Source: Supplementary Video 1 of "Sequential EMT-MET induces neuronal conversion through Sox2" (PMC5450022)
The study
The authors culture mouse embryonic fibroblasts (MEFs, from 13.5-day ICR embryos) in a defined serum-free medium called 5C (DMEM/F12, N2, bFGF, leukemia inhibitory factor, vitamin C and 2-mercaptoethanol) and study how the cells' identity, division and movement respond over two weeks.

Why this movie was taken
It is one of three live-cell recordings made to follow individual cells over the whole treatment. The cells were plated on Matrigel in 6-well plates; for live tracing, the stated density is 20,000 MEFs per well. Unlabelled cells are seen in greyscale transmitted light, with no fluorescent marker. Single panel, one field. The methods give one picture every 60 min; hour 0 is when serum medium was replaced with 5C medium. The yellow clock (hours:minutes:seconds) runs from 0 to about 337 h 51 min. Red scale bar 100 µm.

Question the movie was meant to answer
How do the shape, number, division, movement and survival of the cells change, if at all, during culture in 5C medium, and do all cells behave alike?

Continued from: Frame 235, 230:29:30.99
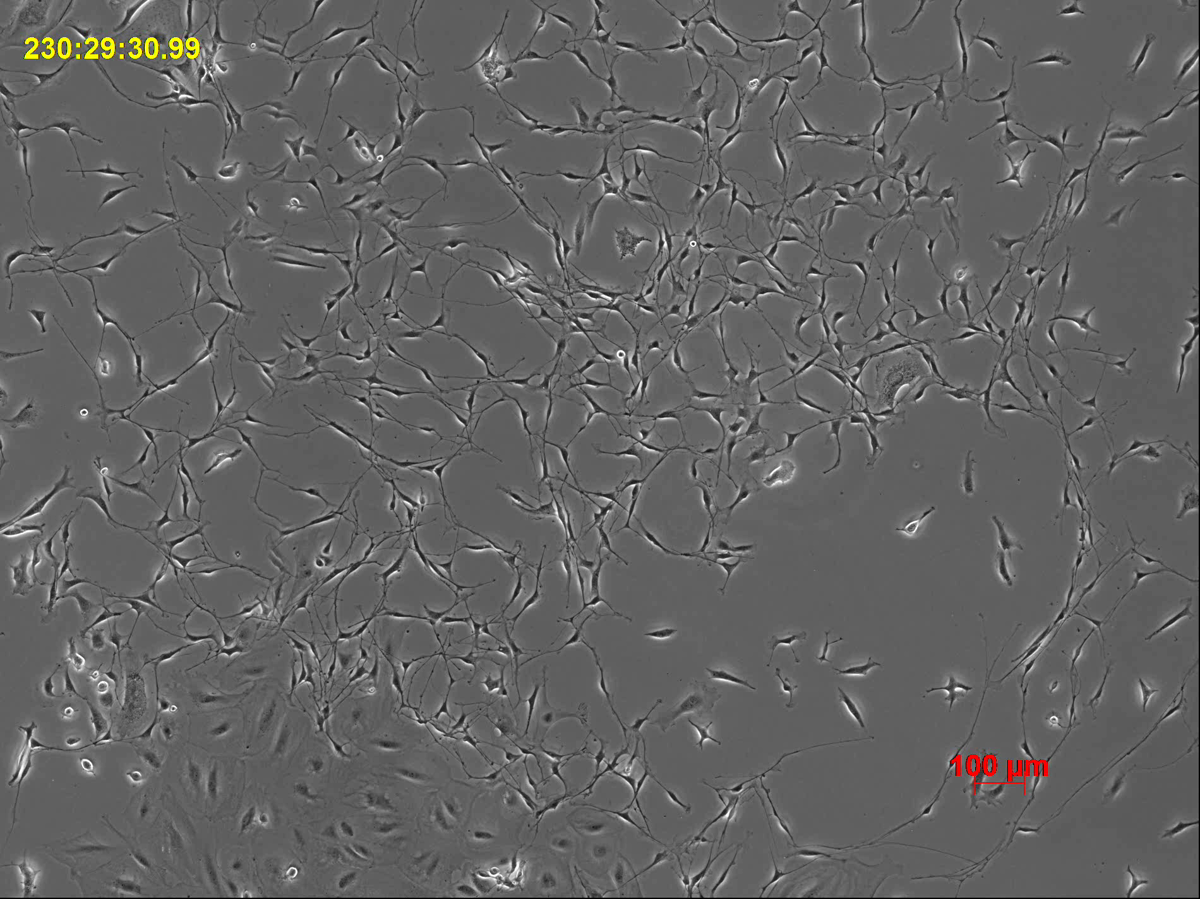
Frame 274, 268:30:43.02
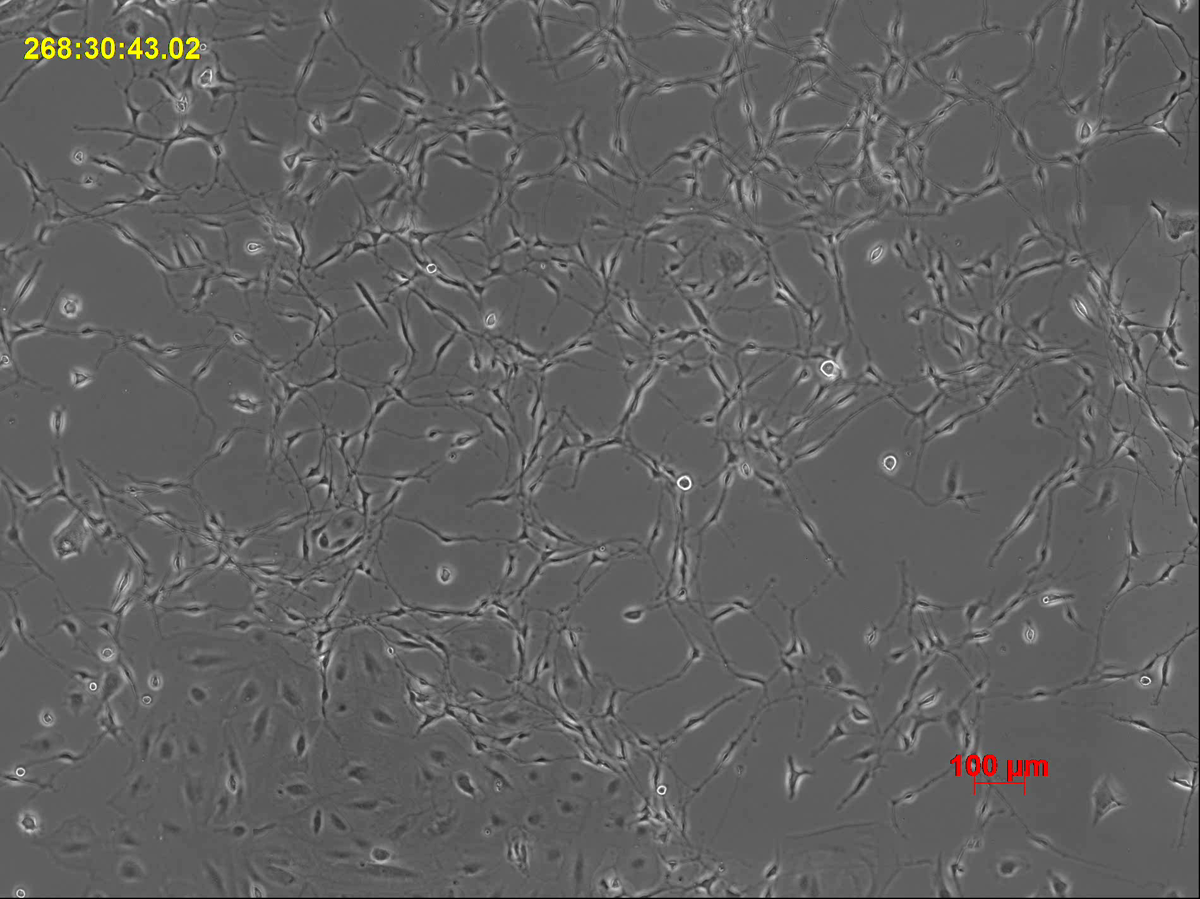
The fine-process cells now colonize the open lower right more than they add to the crowded centre, so the total rises only modestly, to perhaps 600–650 by 250 hours, while the lower right gains about a third. By about 242 hours chains push into the gap. At 256 hours a long curved one runs along its lower side, and by the end branched groups occupy ground held by scattered cells at 230 hours. Crawling along neighbours probably leads, with undetected division contributing. The long right-hand cord breaks up, so that route was not permanent. Elsewhere cells gather side by side into thicker strands around larger openings, again suggesting changeable attraction and alignment.

Broad cells move too: the large granular cell appears to creep some 400 µm up through the network. The flat colony's upper border holds, but nucleated flat cells spread leftward where refractile cells lay.

Scattered round cells, some probably detached or dying, persist. Softer focus from about 261 hours exaggerates bright halos and hides thin arms, so fuller bodies are not evidence of changed identity, and later counts here are unreliable.

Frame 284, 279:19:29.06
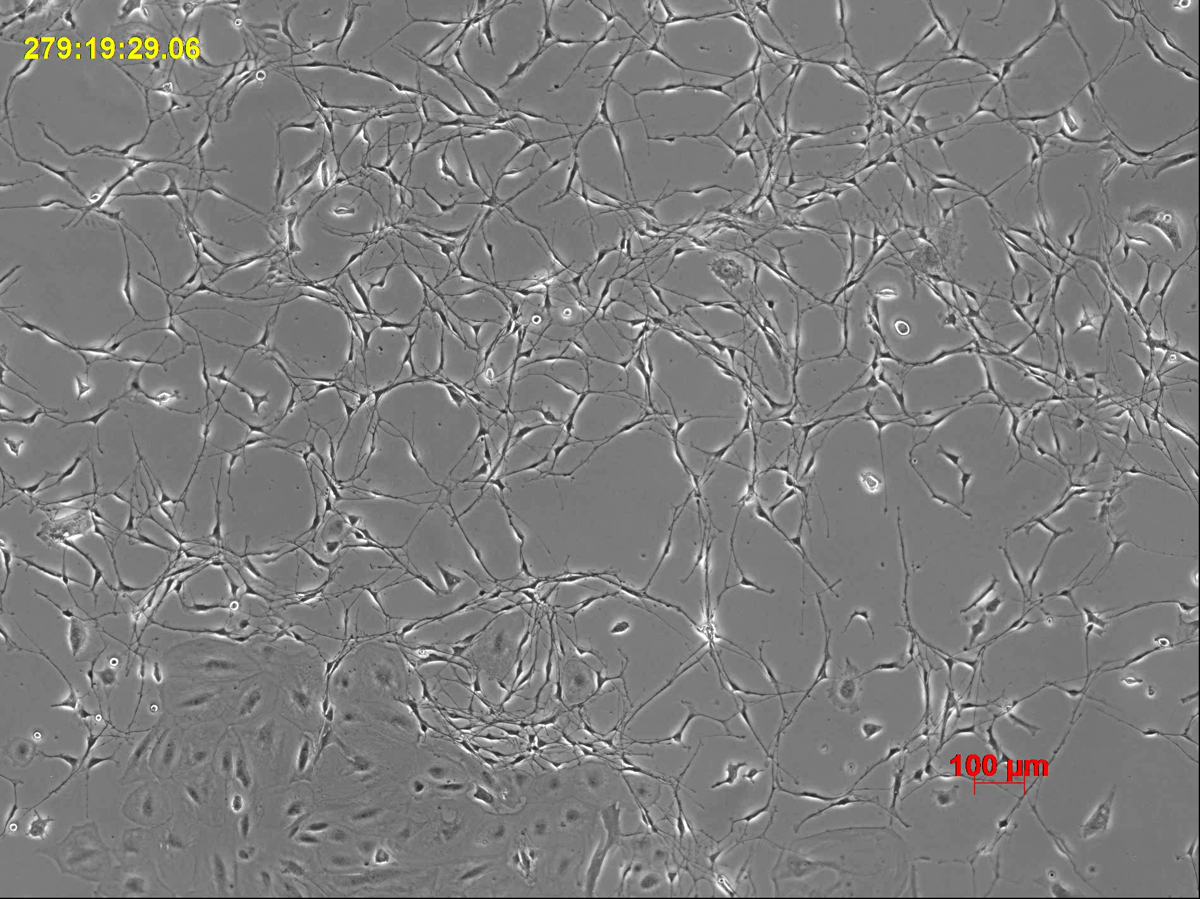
The fine-process cells are now reorganizing rather than multiplying: I estimate about 600, much as at 250 hours, with no clear net gain. With sharp focus back, their small bodies and long hair-thin arms are plain, supporting the earlier caution that their fuller look was optical.

The cells draw together into strands around rounded openings. Some openings, about 200–300 µm across, last for hours although their bordering cells keep rearranging, and several strands converge below centre on a bright knot that endures from 271 hours. Tension and contact guidance probably make such patterns outlast individual links. On the left, a long-armed cell at a junction instead becomes compact and loses its connections. Long, thin arms reach into the lower-right gap for hours without closing it.

The flat colony keeps its upper border, while slender cells pack into a curved band along its upper right, perhaps because the spread sheet blocks easy entry. The low-left disc stays put; the broad granular cell farther left narrows, then respreads.

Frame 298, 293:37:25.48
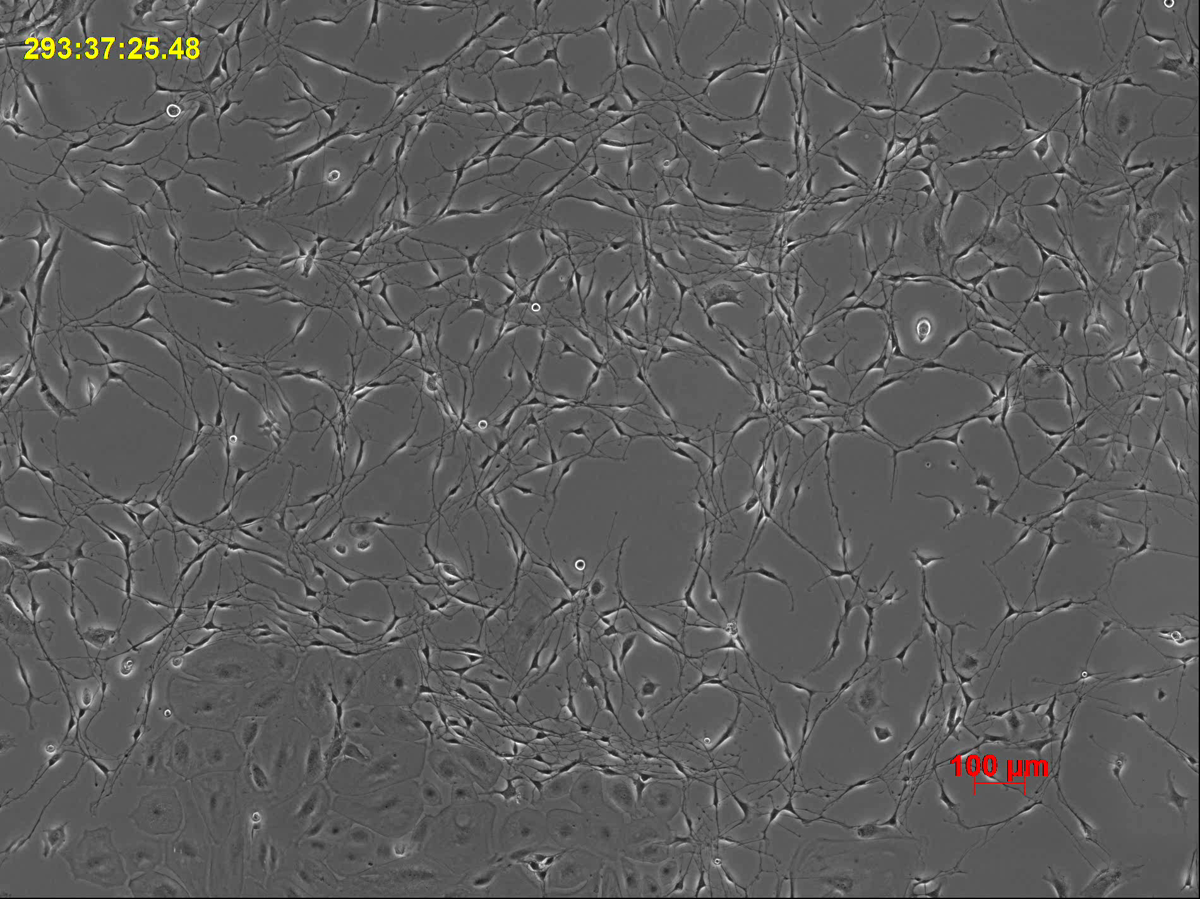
The fine-process population spreads more evenly, its total nearly steady at roughly 600–650. Fuller coverage of the upper left and right is probably mostly dispersal. The clearest new event is a division among the broad cells: the large granular cell that crept up through the network rounds into a bright sphere at about 286 hours, becomes two touching spheres an hour later, and by 288–293 hours two broad, thin cells spread there. Migrating and dividing broad cells thus persist inside the slender network.

The long arch above the flat colony breaks up by about 288 hours, and its cells scatter over that ground. The bright knot loses many of its converging strands, while a new radiating hub right of centre lasts from about 286 hours. The large central opening survives, but one on the left fills and another forms farther left. Strand tension and contact guidance probably balance locally, so each structure has its own lifetime.

At the left edge, much larger elongated cells appear and reshape into a curved file nearly 400 µm long, while the broad granular cell there creeps out of the field. The flat colony's upper border still holds. A round refractile cell right of centre persists for some 14 hours without visible daughters, far longer than the nearby mitosis, favouring weak adhesion or death.

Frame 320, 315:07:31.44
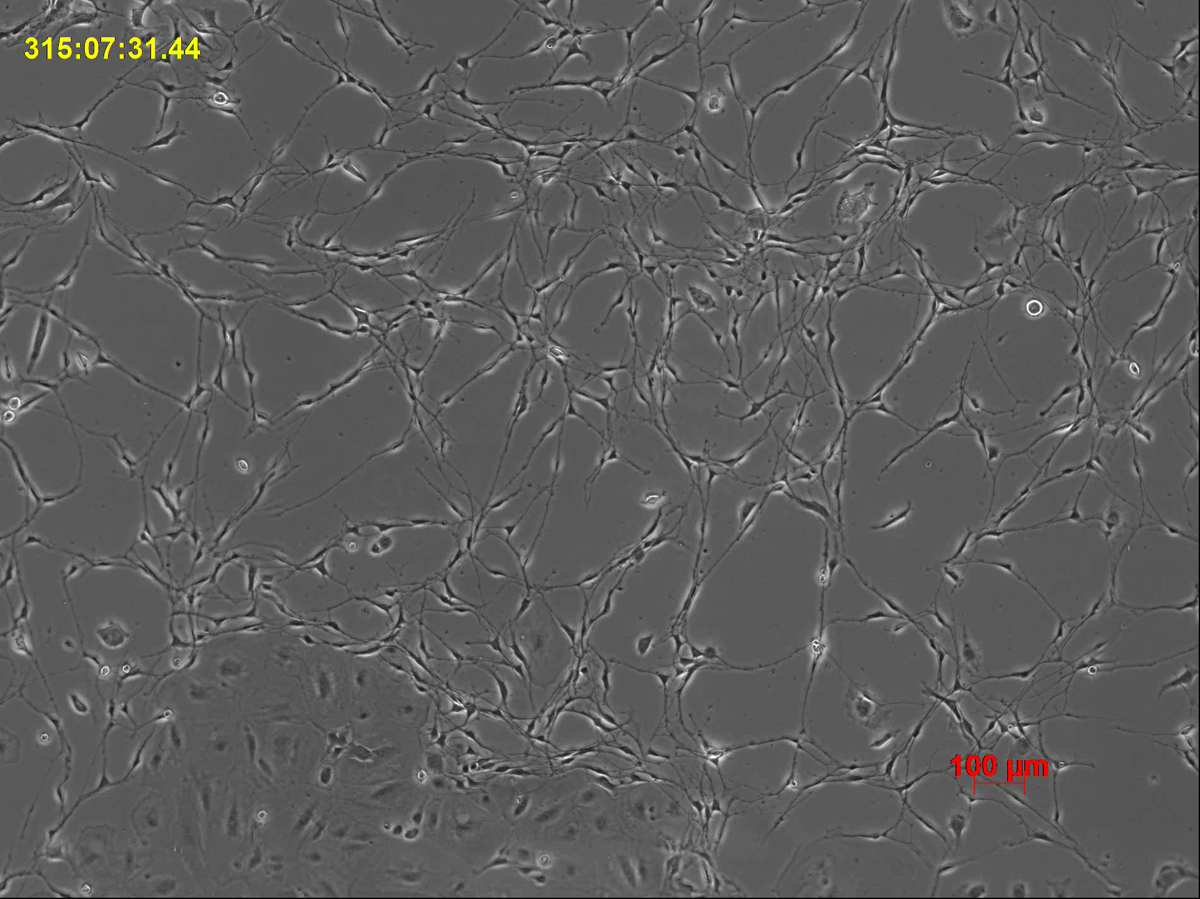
The fine-process network now thins and coarsens: attached cells fall by about 15%, to perhaps 500–600, most clearly in the upper left, which loses about a quarter, and the remaining cells line up in fewer, longer strands around wider openings. Dispersal out of the field and some death, no longer offset by division, are plausible causes. Tension between motile cells probably pulls links together and enlarges the gaps, while alignment keeps some routes. On the left, an oblique strand forms by about 308 hours and largely persists, and other strands converge just above the flat colony. The radiating hub right of centre has dispersed, and a long upright cord now bounds the displaced central opening.

The flat colony's upper border still holds, with slender cells packed along it. At the left edge, the file of large elongated cells breaks up, leaving one spindle.

The round cell right of centre stays single and refractile while drifting roughly 200 µm. After some 35 hours, mitosis is very unlikely; it is probably a loosely attached or dying cell, carried passively.

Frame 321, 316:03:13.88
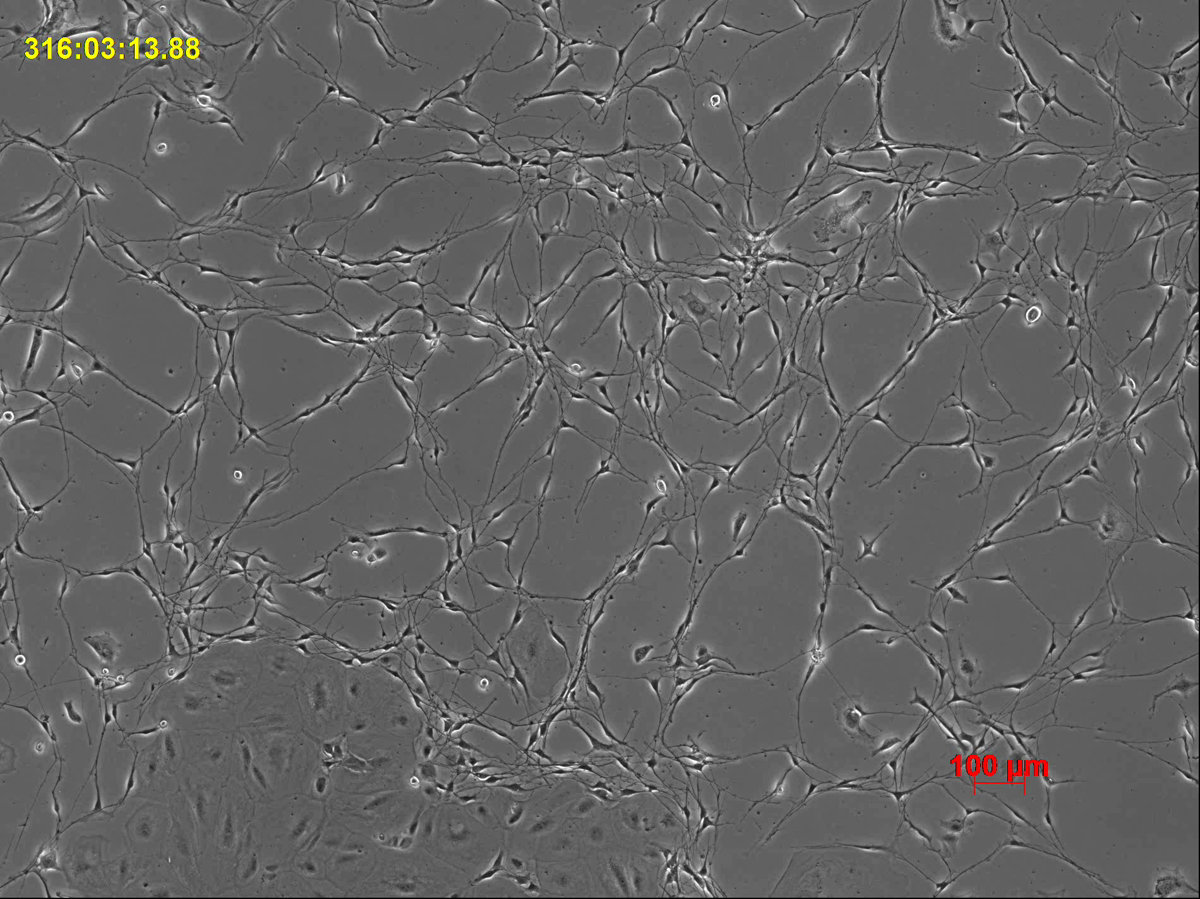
The fine-process network keeps its overall route map over this hour while individual cells rework the junctions, with no clear change in number. Right of and above centre, slender cells converge into a bright, radiating knot close to where a granular broad cell lay, which they may now cover. The bright knot right of the flat colony loosens at the same time. Local tension and contact guidance probably let cells gather at one node as they leave another, while the long upright cord and the larger openings persist.

The broad cells near the new knot remodel in different ways: one granular cell respreads and shows a clear nucleus, whereas another to its right becomes elongated and ragged, so local adhesion probably changes cell by cell. In the open area farther right, an apparently single bright spindle moves roughly 70 µm and puts out several arms, showing that isolated cells can still re-adhere and protrude. The flat colony holds its border. The long-lived refractile cell becomes slightly oval but stays single.

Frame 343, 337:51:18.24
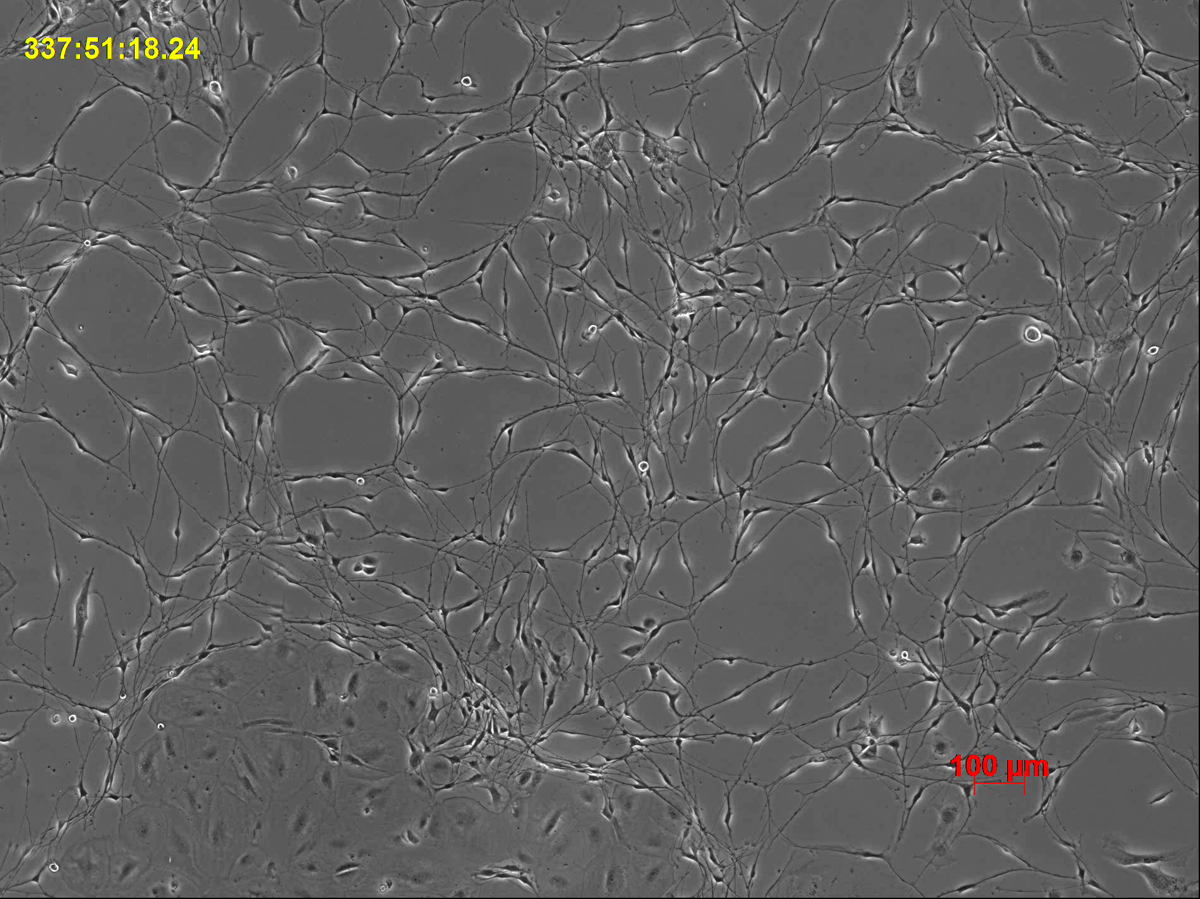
The fine-process cells end the recording still motile, rebuilding their network without clear net growth: I estimate 500–600, so the earlier thinning has levelled off. Knots are short-lived. The radiating one at 316 hours loosens within hours, and another near centre-left at 320 hours is gone by 323. An upright strand forms on the left by about 327 hours and persists between two rounded openings, so strands under tension probably outlast gathering points. The upright cord right of centre is redrawn farther right as its neighbouring opening widens.

The flat colony keeps its upper border while slender cells pack densely along its upper right. Granular broad cells appear to creep upward into the network, and a large spindle takes shape at the left edge. The refractile cell remains single after roughly 57 hours, excluding ordinary mitosis.

Responses to 5C thus stay divergent: a small motile type dominates beside persistent flat cells. Whether it arose by conversion or selection of a minority remains unresolved.

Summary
Fibroblasts taken off serum stay alive, motile and able to divide, but the population's make-up changes. Attached cells rise from about fifty at hour 0 to roughly a hundred by 78 h, while many narrow and draw out long processes, probably as contractility falls. Around 54 and 102 h many round up together, then mostly respread within one to three hours, which fits temporary contraction or loosened adhesion.

By 100 h, small cells with hair-thin arms form a loose local network below centre. These cells expand most after about 166 h, taking attached cells from about 200 at 150 h to about 400 by 192 h and roughly 600 by 250 h. Division is seen among them, and selective proliferation, probably driven by bFGF, best explains such widespread thickening, with migration adding to it. Numbers hold near 600–650 until about 300 h, fall by about 15% by 315 h and level off, while motile cells keep rebuilding cords around open spaces, probably through tension and contact guidance.

Flat, nucleated cells form a separate lower-left colony that grows until about 221 h, after which its upper border scarcely advances.

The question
The movie answers partly. It clearly shows that cells do not behave alike: hour 0 has scattered mixed shapes, 152 h a central network beside a sparse right side, and 268 and 338 h a slender network bordering a flat colony. Movement also differs, although some broad cells travel and some small ones stay put.

Division is shown directly in several cell types: a star-shaped cell (16–17 h), broad flat cells (51–53, 150–152 and 286–288 h) and slender network cells (about 168 and 215–217 h). Hourly pictures catch too few to give rates, so preferential proliferation of the network is inferred. Survival is least clear, because many rounded cells recover and hourly pictures rarely separate death from detachment or emigration. Conversion of fibroblasts versus selection of a minority remains unresolved.

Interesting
1. A cell with slender bipolar processes lies near the centre at hour 0 and keeps that form for at least 18 hours; similar cells gather nearby by 34–60 h and form the network by 100 h. A pre-existing, perhaps neural-crest-derived minority may found it. Confidence is low, since descent was not traced. Barcoding, crest-lineage reporters and imaging every 5–10 minutes would test this.

2. The flat colony and slender cells keep a sharp upper border from about 230 h, with slender cells packed along it. Repulsion, differential adhesion or a physical barrier could cause this. I am confident of the segregation, not the cause. Staining cadherins, ephrins and matrix, then blocking candidates, would help.

3. Mass rounding at 54 and 102 h is largely reversible, roughly doubling the share of compact cells for about an hour. Other interruptions, near 30, 78, 126 and 150 h, bring no such jump, so the difference need not reflect cell age or composition; the handling probably differed. Confidence is high for reversibility, low for the cause. Identical timed medium changes, with ROCK inhibition and adhesion staining, would test it.

